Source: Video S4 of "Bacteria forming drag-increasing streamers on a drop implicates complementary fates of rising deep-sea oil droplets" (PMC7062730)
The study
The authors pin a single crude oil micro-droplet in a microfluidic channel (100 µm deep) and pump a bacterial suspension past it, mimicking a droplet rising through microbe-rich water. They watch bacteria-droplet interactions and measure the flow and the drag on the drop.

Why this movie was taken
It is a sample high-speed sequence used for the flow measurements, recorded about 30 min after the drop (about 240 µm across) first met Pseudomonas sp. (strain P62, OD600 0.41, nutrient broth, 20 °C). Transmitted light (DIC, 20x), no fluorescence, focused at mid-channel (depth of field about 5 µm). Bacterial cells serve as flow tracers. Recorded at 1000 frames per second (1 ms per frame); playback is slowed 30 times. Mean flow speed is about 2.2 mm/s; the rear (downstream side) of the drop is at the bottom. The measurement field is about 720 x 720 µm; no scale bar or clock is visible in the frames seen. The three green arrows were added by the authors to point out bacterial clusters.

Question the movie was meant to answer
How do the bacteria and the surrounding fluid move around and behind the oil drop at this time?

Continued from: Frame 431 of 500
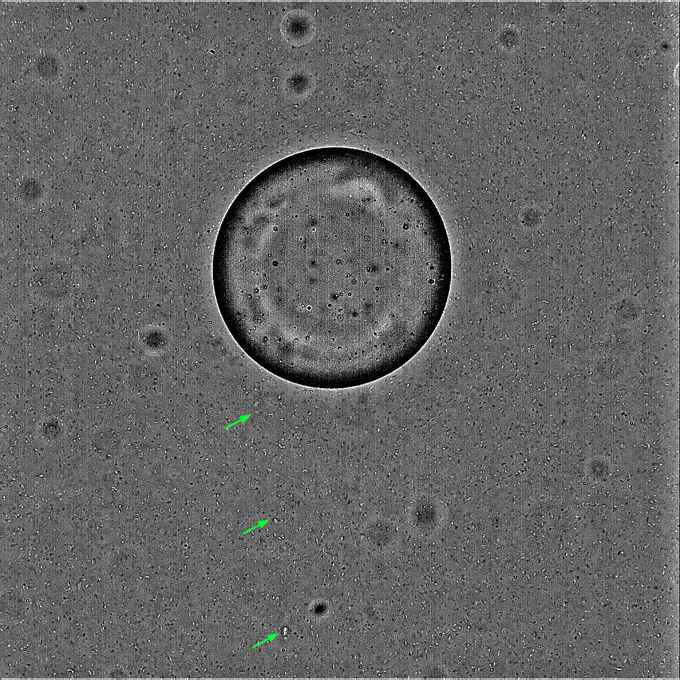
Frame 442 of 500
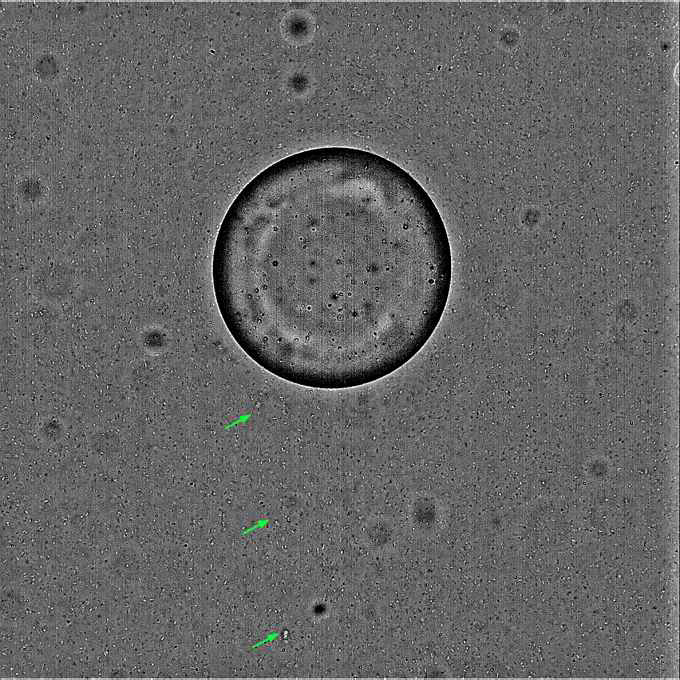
The presumed EPS thread lengthens again as the recovered flow overtakes its tension. Over these 11 ms the farthest cluster moves about 3 µm downstream, the middle one about 2 µm and the nearest about 2 µm, mostly sideways. Free cells to the side of the drop speed up from about 2.4 to nearly 3.0 mm/s and travel about 30 µm, so the thread carries its load in a strong, continuing flow.

The nearest cluster's oblique path follows the local flow that hugs the drop before turning downstream. That suggests a thread running on up the drop's flank, with its anchor some way upstream of the nearest cluster and not at the rear pole.

The turn comes about 105 ms after the previous one and again follows a flow minimum, which fits a periodically pulsing supply, probably the pump. The drop's rim stays fixed.

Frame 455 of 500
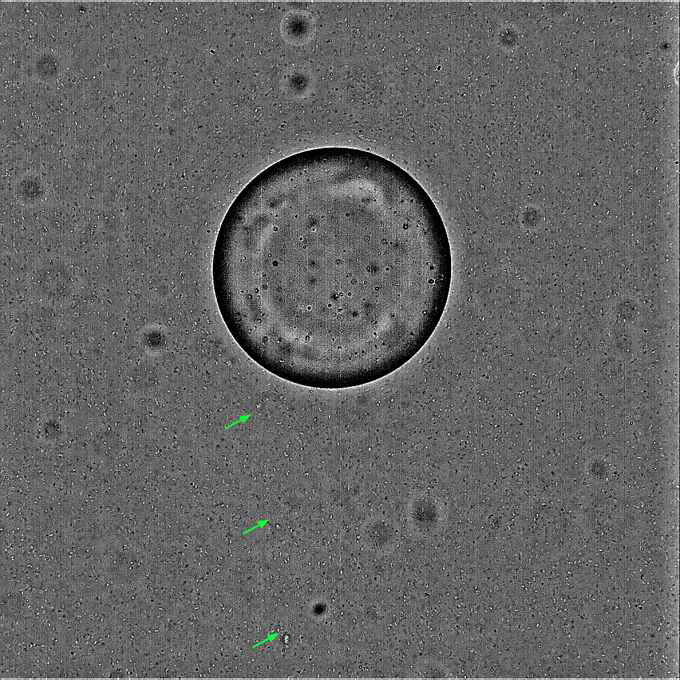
Strong viscous drag keeps stretching the presumed EPS thread. Over these 13 ms the farthest cluster moves about 5 µm further downstream, steadily, the middle one about 4 µm and the nearest 1-2 µm. The farthest has now regained nearly all of the 8-9 µm lost in the fourth recoil, so the thread and its anchorage survive another load cycle without visible weakening.

Free cells to the side of the drop reach about 3.1 mm/s, the fastest of the movie so far, and travel about 40 µm, while the farthest cluster averages about 0.4 mm/s. The flow therefore overshoots its resting speed after the dip. The drop's rim stays fixed, but that says little about the added pull: oil-water tension typically resists deformation far more strongly than a thread pulling with perhaps a nanonewton or less. The thread could therefore add drag without visibly changing the drop's shape.

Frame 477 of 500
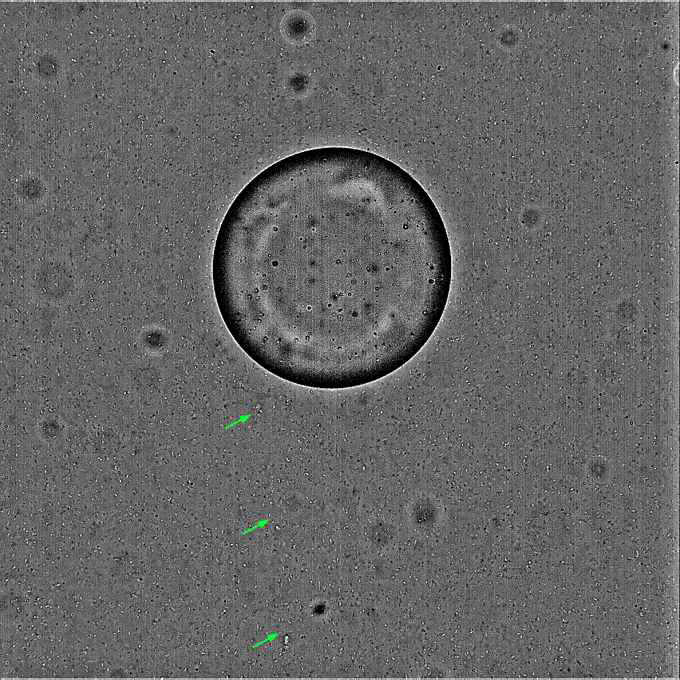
The presumed EPS thread comes back near balance after a slight overshoot, so the fourth cycle appears complete. The farthest cluster moves another 1-2 µm downstream in about 12 ms, then eases back by less than 1 µm; the middle and nearest clusters follow, ending about 1 µm downstream. Free cells to the side of the drop slow from about 3.0 to 2.4 mm/s over the same time and travel about 58 µm, so the small return is the thread relaxing after the brief surge in drag.

Added up, the farthest cluster lost 8-9 µm and regained about 9 µm in this cycle, leaving no clear net lengthening. It does rest about 4-5 µm downstream of its place before the first recoil, and the middle cluster about 6 µm. A somewhat stronger recent flow can explain nearly all of the shift of the farthest, but not all of that of the middle, so a few micrometres of slow yielding near the drop remain possible.

If the rhythm of a little over 100 ms holds, the next recoil should begin only around or after the movie's end.

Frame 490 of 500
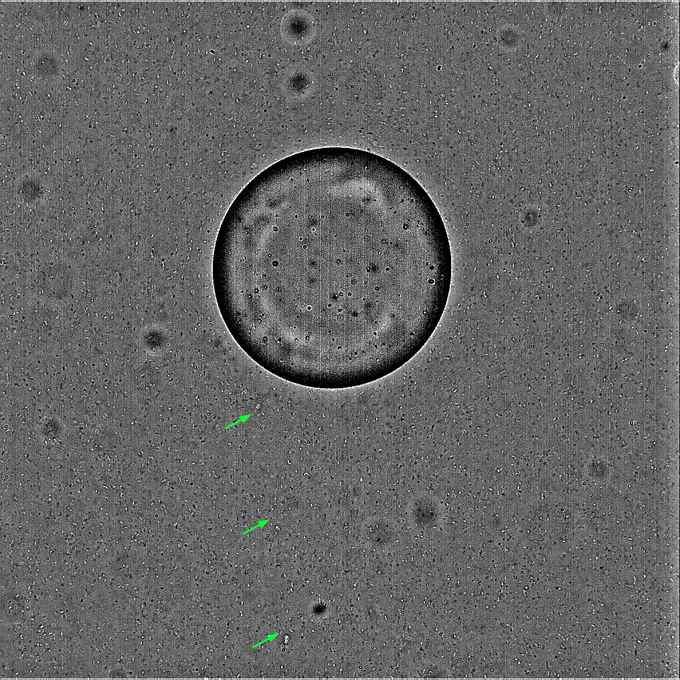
The presumed EPS thread stays near balance, its tension matching the viscous drag, so the tethered clusters barely move over these 13 ms. All three shift by less than about 1 µm, and the second row is equally still. Free cells to the side of the drop pass at a steady 2.4-2.5 mm/s and travel about 32 µm, so both threads are held in a continuing flow.

No fifth flow dip or recoil has begun, and at the earlier spacing none is due yet. Across the cycles the farthest cluster behaves like a simple damped spring: it approaches its balance with a time constant of roughly 30-35 ms. Each dip is about as short as that, so the thread has time to shorten only part of the way before drag returns, and its length trails the flow by some 12 ms. Its reach therefore smooths the pulsing load and does not copy it exactly. The anchorage holds and the rim stays fixed.

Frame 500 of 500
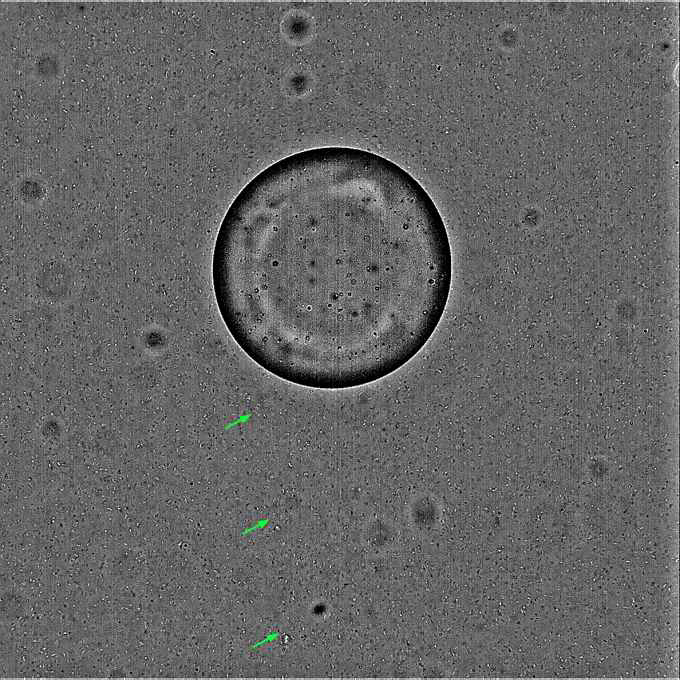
The presumed EPS thread stays at balance to the end of the movie, with its tension matching viscous drag. Over these last 10 ms the three clusters and the second row shift by only a few tenths of a micrometre, while free cells to the side of the drop travel about 26 µm. No fifth flow dip begins, and at the earlier spacing one would be due only around or just after the end.

Over half a second, then, Pseudomonas near the drop behaves in two ways: free cells pass with the fluid, while two rows of cells and clusters remain held behind the oil and move back and forth together. Every recoil follows a roughly halving of the flow, about nine times a second, which shows that changing drag moves them; the pump is the likeliest source but is not itself seen. Compliant EPS tethers explain the holding best and would pass their drag to the drop. Free cells among and just inside these rows also travel more slowly than those at mirror-image places on the other side of the wake, as expected if the threads brake the fluid. The polymer, its anchor and the added force remain inferred.

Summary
A pinned oil drop holds two presumed streamers of extracellular polymer (EPS) carrying Pseudomonas, while free cells pass with the flow. One streamer carries the three marked clusters and several smaller bodies; the other is a short, unmarked row nearer the wake's centreline. From 1 to 64 ms the farthest cluster moves only about 11 µm while free cells beside the drop travel about 155 µm. The flow then pulses: free-cell speed drops from about 2.5 to 1.1-1.4 mm/s, with minima near 91, 197, 310 and 416 ms, and recovers to 2.7-3.1 mm/s. Each dip is followed about 12 ms later by the turning point of a recoil. The farthest cluster retreats 9-10 µm, the middle one 6-8 µm and the nearest about 3 µm along the flow, and the second row recoils in step. All then re-extend and settle. The clusters end downstream of their first positions, the farthest by about 15 µm, of which 11 µm is the initial slip as flow recovers from a low speed. Throughout, the drop's rim stays round and fixed.

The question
The movie answers in large part. Free cells split ahead of the drop, pass its sides at about 2.3 mm/s on average, and converge behind it. Between dips, fluid on the midline is slow behind the oil, about 0.2 mm/s some 25 µm downstream, and recovers to about 1.5 mm/s by 280 µm, with no backward flow. The wake is lopsided. About 50 µm off the midline on the streamer side, fluid moves at roughly 0.3 mm/s some 60 µm behind the drop and 1.1 mm/s some 250 µm behind it, against 0.7 and 1.5 mm/s at the mirror-image places. Upstream the two sides match closely. The threads therefore probably brake the fluid passing them.

Holding is clearest in frames 1-64, recoil in 75-103, 178-208, 295-323 and 401-428, and rest in 234-278 and 477-500. Tethering by compliant EPS threads is well supported, but the polymer and anchors are unseen, and the added drag on the drop is not measured here.

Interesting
1. The flow pulses about nine times a second, and the farthest cluster follows it like a damped spring with a time constant of roughly 30-35 ms. The pulses thus act as an unplanned mechanical test of the streamer. I am confident that flow drives the recoils, and less so that the pump is the source, though a peristaltic pump drove a closely similar chip (PMC6760120). Changing the pump rate should shift the frequency.

2. Stretching is uneven: the part between the nearest and middle clusters generally changes length more than the part farther out. Tension building up toward the anchor would do this, but sideways bending could contribute. The nearest cluster moves obliquely along flow hugging the drop, so the anchor may lie up the flank and not at the rear pole. The middle cluster also gains about 3 µm that the flow does not explain, perhaps slow yielding. EPS staining and imaging through depth would test these ideas.

3. Small bodies over the drop keep their positions for half a second, whereas in a companion movie of a drop just after pinning they circulate over a mobile surface. Adsorbed cells, polymer or surfactants may have stiffened the interface, but wall contact or different timing between the movies could also explain it. Confidence is low. Refocusing through the drop and comparing it with a cell-free drop of the same age would distinguish these.

